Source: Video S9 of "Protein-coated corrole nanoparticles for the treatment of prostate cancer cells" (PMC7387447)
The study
The authors make nanoparticles with a core of a fluorescent, lipophilic gallium corrole, called (2)Ga, coated with human serum albumin (HSA). They test how these particles interact with cultured human prostate cancer cells (DU-145) and how they affect them.

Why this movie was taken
It is part of the tests of what the albumin coat does. The particles were coated with HSA tagged with the green dye FITC, so that corrole and protein could be followed separately. This version was done in serum-free medium, to check whether exchange with untagged albumin from the medium matters. Only the (2)Ga channel is shown (red, the corrole's own fluorescence); the FITC channel of the same field is a separate movie. Live cells, single panel, no transmitted-light image. The printed clock runs from 00:00 to 29:00 min over 30 frames, about 1 min apart. The dose (20 µM in the related experiment), the exact moment of particle addition and the scale are not confirmed for this file.

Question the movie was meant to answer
Without serum, how does the corrole signal behave over time, and where is it seen?

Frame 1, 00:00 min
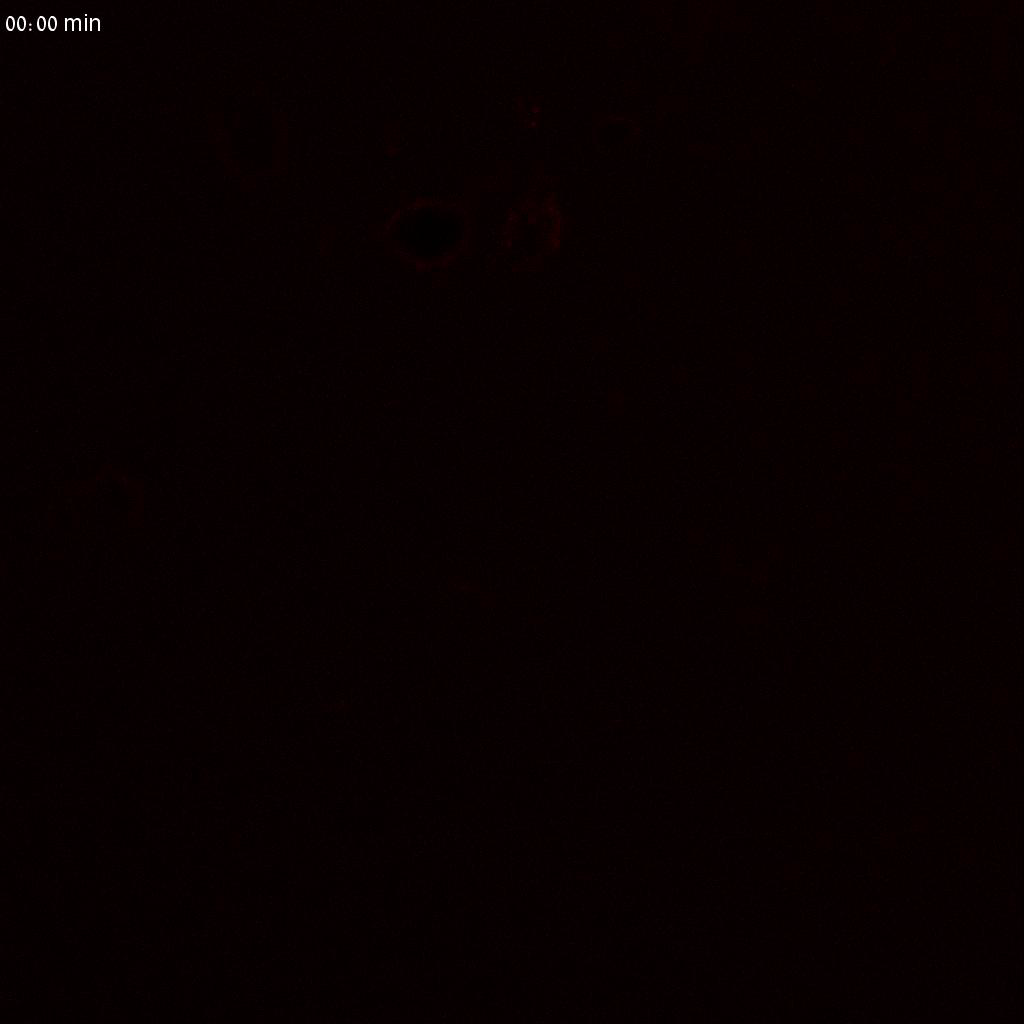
DU-145 cells, an adherent prostate cancer line, are meeting nanoparticles in which a hydrophobic gallium corrole core, (2)Ga, is kept dispersed in water by a coat of human serum albumin. Corrole can reach such cells in two main ways: the cell may engulf whole particles by endocytosis, which typically gives puncta, or the lipophilic corrole may leave the particle and dissolve into cell membranes, which would outline cells and then their internal membranes. Tightly packed corrole probably fluoresces weakly through self-quenching, so brightening could report both arrival and release into lipid. Leaving out serum removes the outside albumin and lipoproteins that could replace the tagged coat or carry corrole away.

At the start, the cells hold almost no corrole inside, but their surfaces are just beginning to bind it. At least four cells of the upper group carry faint (2)Ga rims, and three of these have interiors darker than the medium, most clearly one rounded cell. Weakly fluorescent particles therefore already surround the cells and are excluded from them; the companion albumin channel of this field shows the same, with tagged albumin throughout the medium and the cells as dark silhouettes. Flatter cells are not yet resolved, and cell health cannot be judged.

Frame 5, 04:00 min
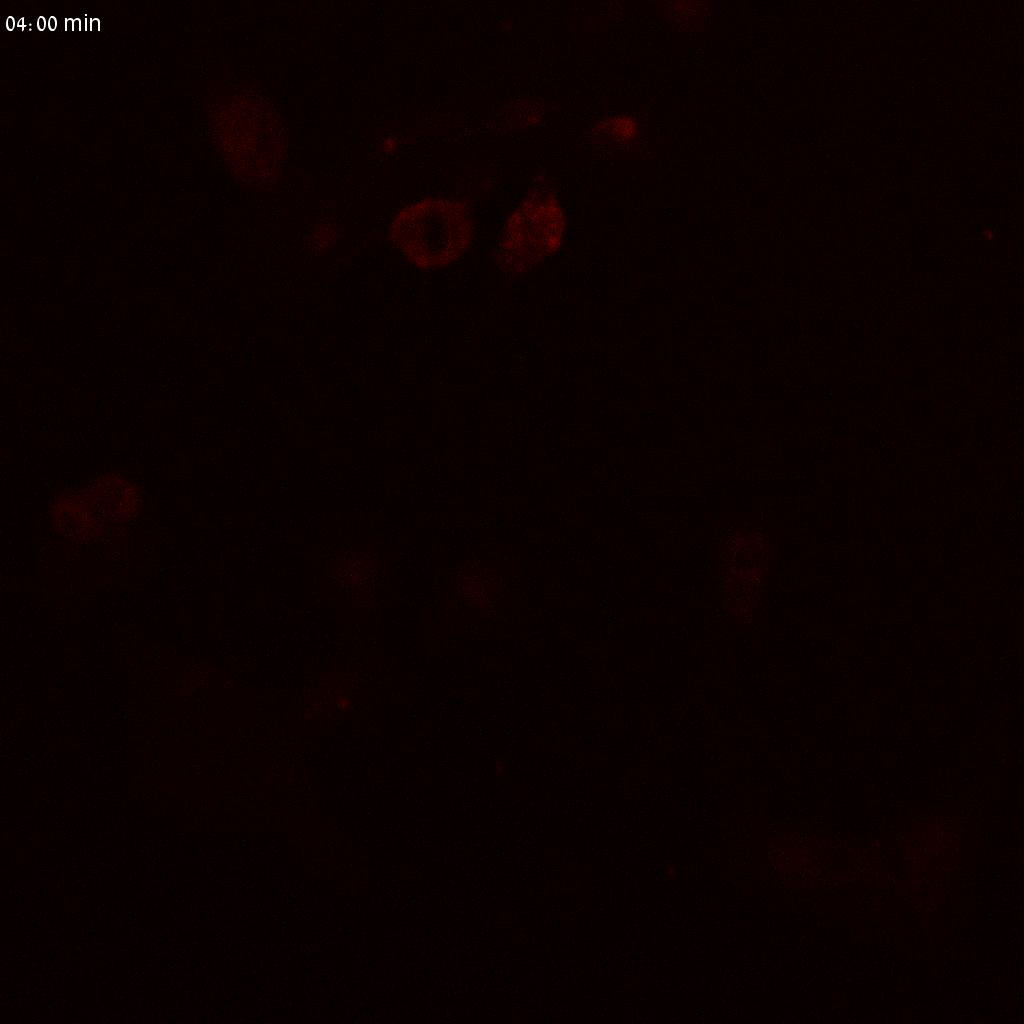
Corrole is entering the cells from the surface inward, within minutes. In the two most strongly labelled cells of the upper group, one rounded and one spindle-like, (2)Ga first strengthens as a rim by 1 min, then the labelled zone thickens; by 4 min the spindle-like cell is nearly filled, while the rounded one keeps a shrinking dark centre, probably its nucleus or the part corrole has not yet reached.

Flat, spread cells also become faintly visible from 1 min, but they brighten little after 2 min. This is mainly an optical limit: their albumin-excluding shadows in the companion channel are shallow and fade further from 2 to 4 min, as expected when less of each thin cell lies in the imaged slice, so their loading may continue unseen.

The mostly diffuse, inward spread favours corrole leaving the particles and passing through membrane lipid, with brightening perhaps boosted by relief of quenching. A related gallium corrole carried on transferrin was reported to be released into the DU-145 plasma membrane and then redistribute to organelles (PMC9841519). Rapid endocytosis remains possible, since the spindle-like cell is granular and a few bright spots are present. In the companion channel, albumin stays outside the cells at this stage, so the coat has not entered in bulk with the corrole.

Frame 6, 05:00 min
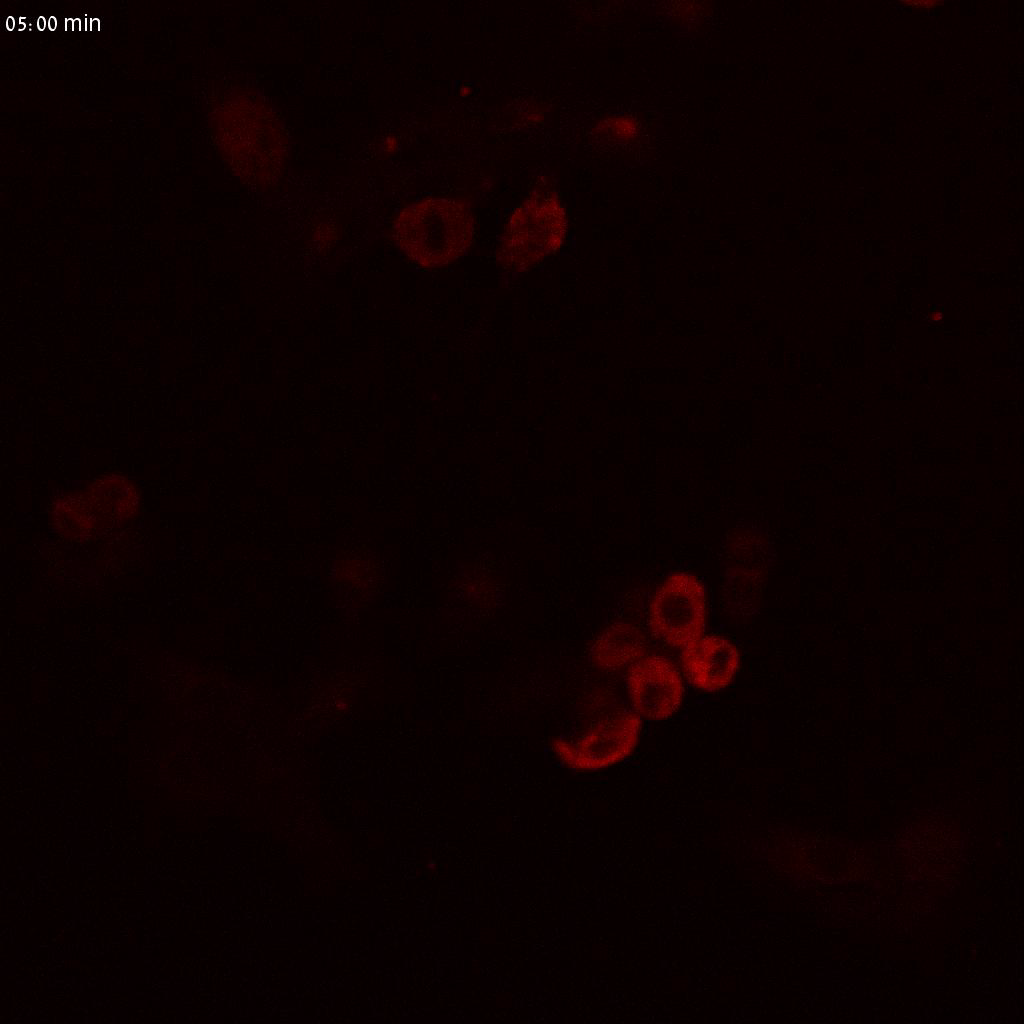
A clump of about five rounded cells, already loaded with corrole, has come into the imaged plane. The cells probably drifted or settled in as loosely attached cells, because nothing distinct occupied their site one minute earlier, and the resident cells show no comparable jump. Their sudden appearance therefore should not be read as one-minute uptake.

The newcomers show where corrole goes: (2)Ga fills a thick cytoplasmic zone around a darker centre in several of them, most likely the nucleus. A lipophilic dye would be expected to do this, dissolving into the ER, mitochondria and other cytoplasmic membranes while the nuclear interior offers little lipid. Densely packed endosomes could look similar at this resolution. The persistent dark centre in the resident ring-shaped cell now fits a nucleus better than a region still waiting to fill.

The clump outshines most attached cells, probably because round, thick cells fill the imaged slice and floating cells meet particles on all sides. Gross leakiness is a poor explanation: the two clump cells caught in the companion albumin channel at this minute are dark, so they still exclude tagged albumin.

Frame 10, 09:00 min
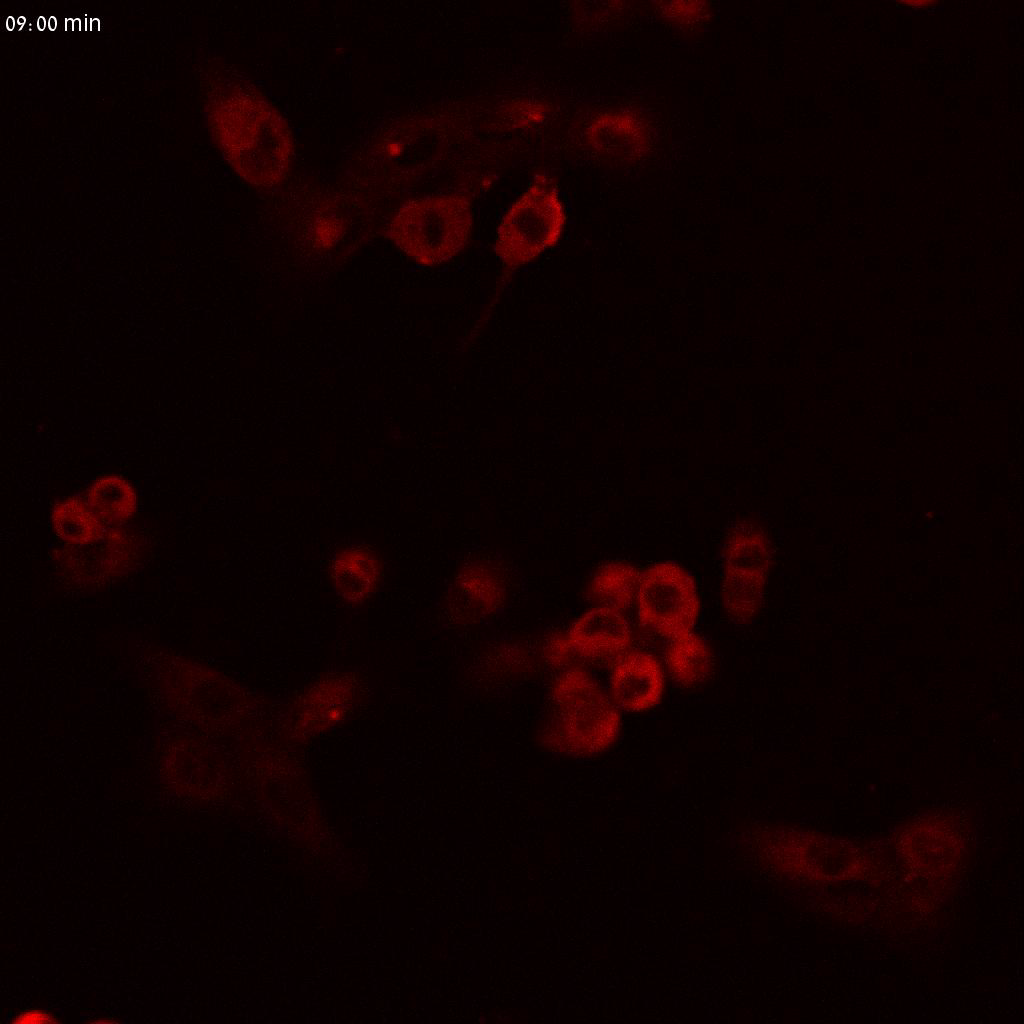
Corrole loading now visibly reaches the attached population, including flat, spread cells. Their (2)Ga signal climbs from 5 to 9 min, revealing cytoplasm around dark oval nuclei. Part of this climb is optical, because their albumin-excluding shadows in the companion channel deepen over the same minutes, meaning more of each cell lies in the slice. Allowing for that, corrole per imaged cell volume still rises, by very roughly a third, and flat cells are then not clearly poorer in corrole than the rounded ones. The spindle-like cell that had nearly filled also has a clear dark centre by 7 min, supporting nuclear exclusion, although a small focal change could have exposed it. A thin process trailing from this cell becomes clear too, as expected if corrole enters its membranes.

Several flat cells hold brighter spots or patches beside the nucleus, some persisting from 5 min. These may be endosomes or Golgi/ER membranes, so lipid partitioning and endocytosis could both contribute.

More of the clump comes into view by 6 min and the clump then brightens only modestly. One of its outer cells blurs and fades by 9 min, more likely leaving the focal plane than losing corrole.

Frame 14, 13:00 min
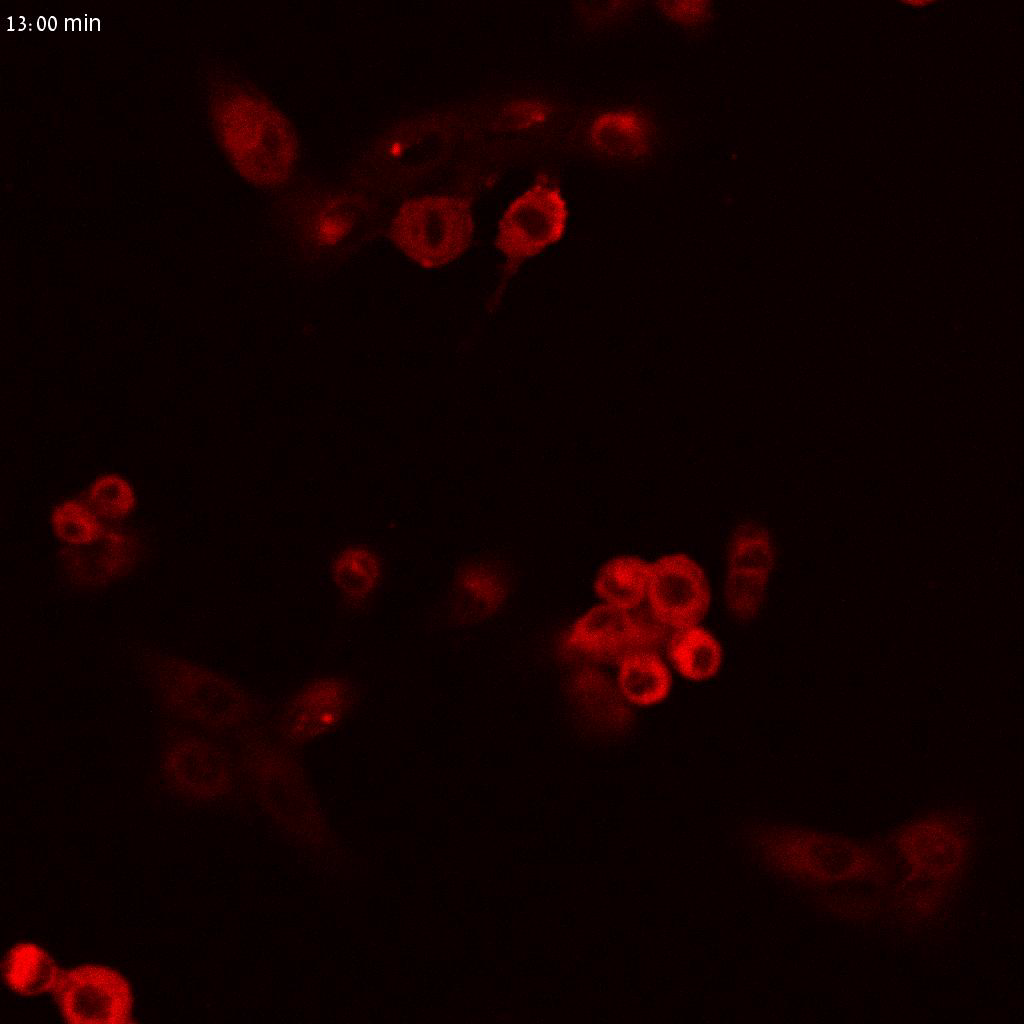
Corrole loading of the flat cells continues and comes close to a plateau by about 12 to 13 min. They look slightly dimmer through 10 to 12 min and recover by 13, but their albumin-excluding shadows in the companion channel weaken and deepen in step, so the dip is a focal shift rather than loss of corrole. At matched shadow depth, most flat cells are about 1.3 to 1.5 times brighter at 13 min than at 9. The spindle-like cell stops gaining by about 11 min and the rounded upper cell by 12 to 13, which suggests that uptake and release are approaching balance or that accessible membrane is filling.

The distribution is stable: (2)Ga fills the cytoplasm, nuclei stay dark, and bright spots persist beside nuclei in several flat cells, probably endosomes, Golgi or lipid-rich membranes. In the doublet next to the clump, a bright line marks the boundary between the two cells, as expected if two corrole-bearing membranes lie side by side.

The clump is tilting or rolling: one blurred outer cell sharpens and brightens while another fades, supporting focal movement rather than corrole loss. Two heavily loaded rounded cells also drift in at the field's edge. The spindle-like cell's trailing process shows a shorter visible length, through retraction or a focus change.

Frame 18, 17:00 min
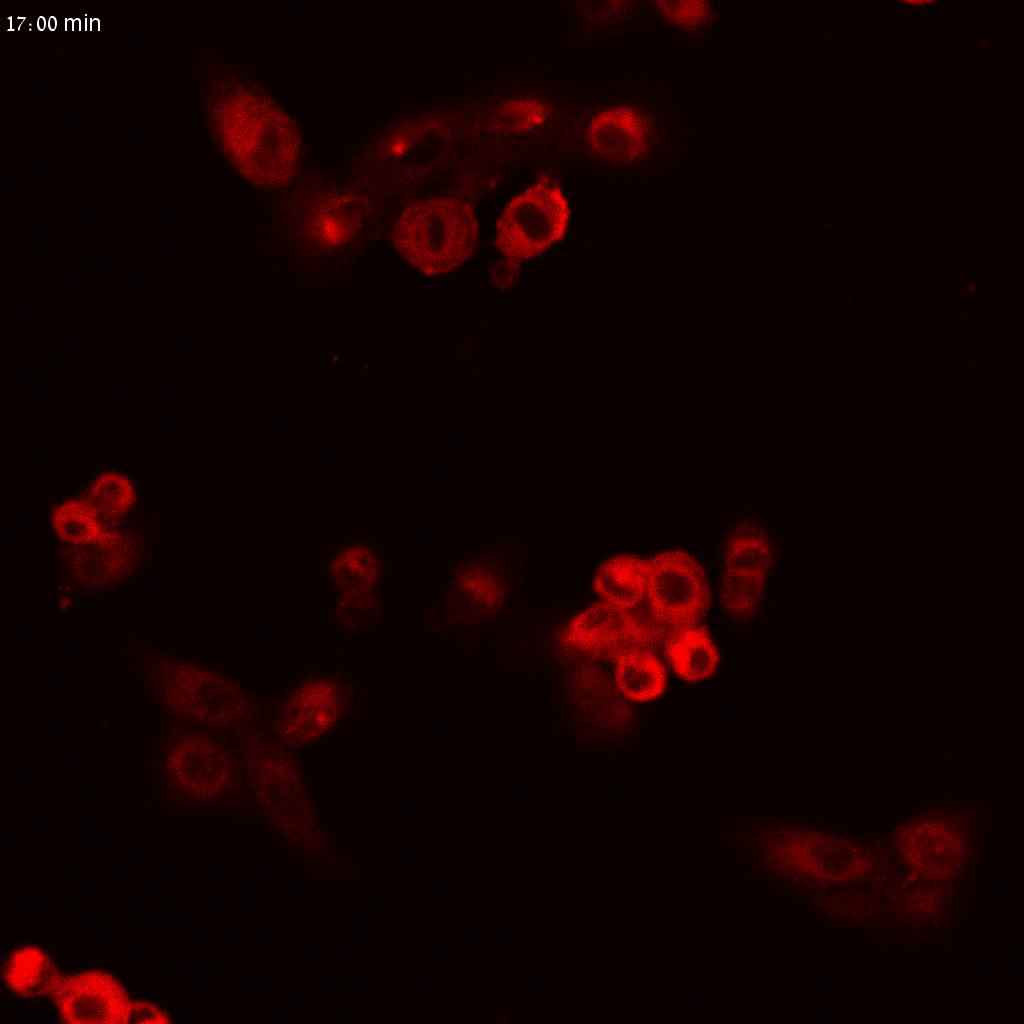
The cell with the trailing process is now reshaping that process while corrole loading stays at its plateau. The process thickens at its base at 14 min. By 15 to 16 min its near part has shortened into a round swelling, leaving a faint distal remnant, and by 17 min a small ring-like body sits against the cell. A corrole-bearing rim around a dimmer centre fits a membrane bleb or a retracted, swollen process; in the companion channel this body excludes tagged albumin, so its membrane is sealed. Loss of adhesion, cytoskeletal collapse or early injury could cause this, but the cell body keeps its outline and dark nucleus, so death cannot be inferred. A faint rounded lobe, which also excludes albumin, becomes visible beside a small isolated cell from 14 min, either a bleb or a neighbour entering focus.

Flat cells brighten through 15 to 16 min and partly dim at 17. Their albumin-excluding shadows deepen and then weaken in step, so this is mostly the amount of cell in the imaged slice, not new uptake or loss. Nuclei remain mostly dark, although one shows a faint central spot, possibly a nucleolus or overlying membrane.

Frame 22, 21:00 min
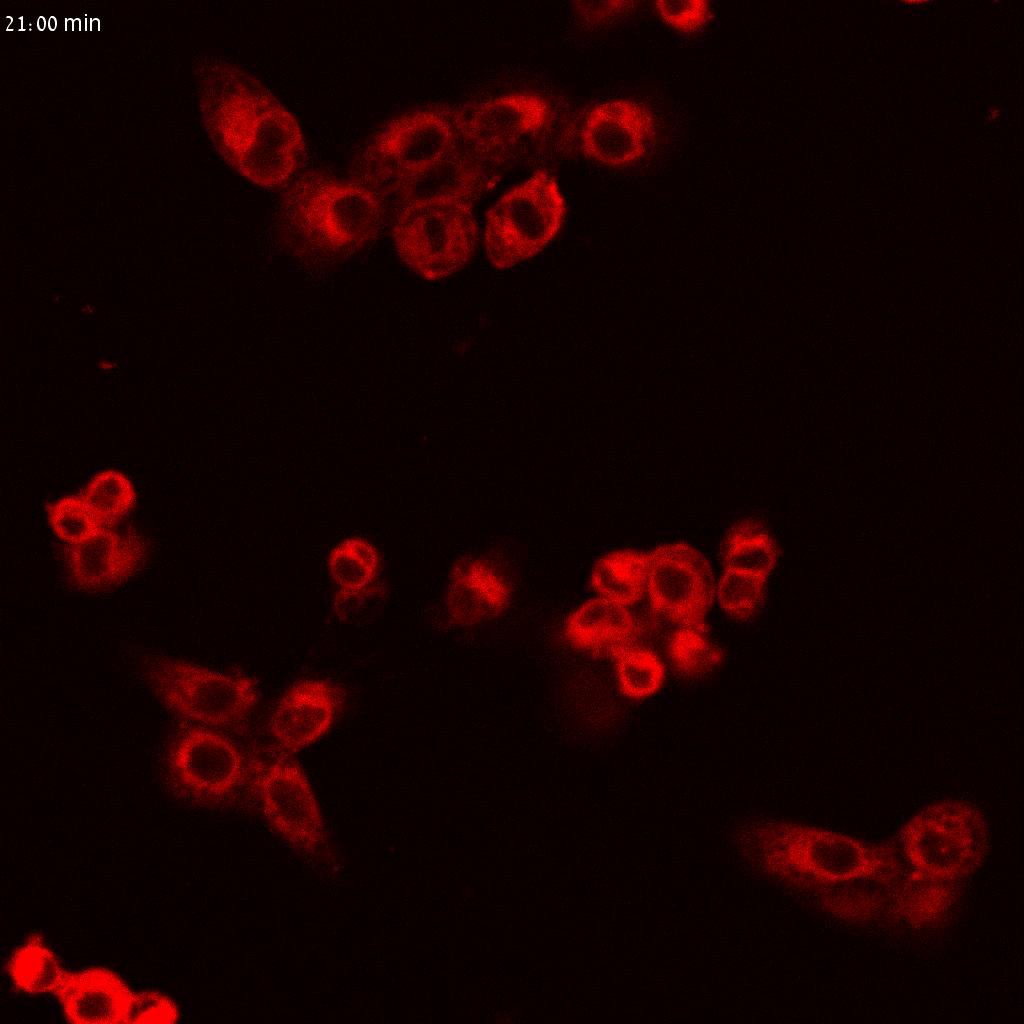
The cells are becoming rounder and the first one loses its barrier to albumin, while corrole sits in an extensive cytoplasmic membrane system. Little changes by 18 min; from 19 to 21 min flat cells across the field brighten and sharpen together. Their albumin-excluding shadows deepen to match, so more of each cell lies in the slice, because the plane is lower, the cells are taller, or both; corrole per imaged volume does not rise.

(2)Ga forms a grainy, mesh-like pattern, strongest around sharply dark nuclei, as expected for ER and probably mitochondria. The bright perinuclear spots in the upper flat cells give way to broad labelled zones, so my endosome reading weakens; some were probably membrane-rich regions sliced near the cell top.

Membrane injury is beginning. One outer clump cell sprouts small corrole-bearing buds from 18 min, probably blebs, as its dark centre fades. The small ring-like body is last distinct at 20 min, and at 21 the cell body occupies its site; this cell's cross-section grows by about a quarter from 18 to 21 min, fitting bleb reabsorption or merging during swelling. At 21 min the companion channel shows tagged albumin starting to fill the tapered cell of the four-cell cluster, which had excluded it at 20, so its plasma membrane has become permeable, although its (2)Ga pattern changes little.

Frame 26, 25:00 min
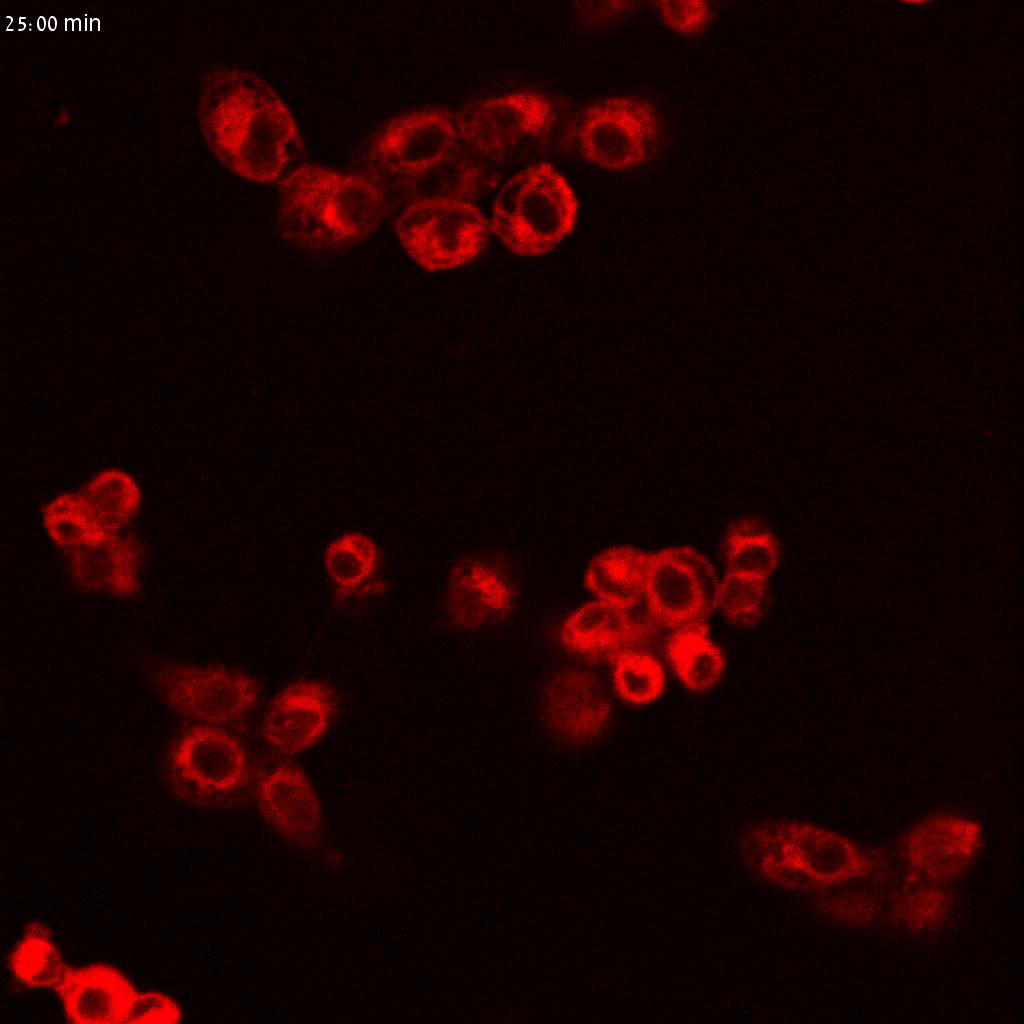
Several corrole-loaded cells are now swelling, and some lose plasma-membrane integrity. In the upper group, the cell that had the trailing process loses its pointed corners from 22 min and is round by 24 to 25, with dark gaps between its bright perinuclear zone and a thin surface rim. Other flat cells show dark, vacuole-like spaces in their outer cytoplasm. Rounding with such watery gaps fits swelling, which in necrotic death leads through blebbing to rupture (PMC3513597).

Two cells show the break in the (2)Ga signal itself. In the flat group near the clump, a round cell with clear peripheral gaps at 23 min abruptly shrinks into an irregular, hazy body at 24, with corrole signal now over its nucleus. In the upper group, the rounded cell beside the former trailing-process cell loses its dark centre and round outline at 23 to 24 min and brightens by about 40% from 22 to 25. The companion channel shows tagged albumin entering these same two cells at 24 and 23 min, so membrane rupture explains both better than focus.

The blurred cell beneath the clump returns and intact flat cells dim slightly, so the focal plane has probably moved up. Corrole itself, light (gallium corroles can act as photosensitizers) or serum-free handling could cause the injury; no untreated control is visible here. Intact cells keep dark nuclei and show no further loading.

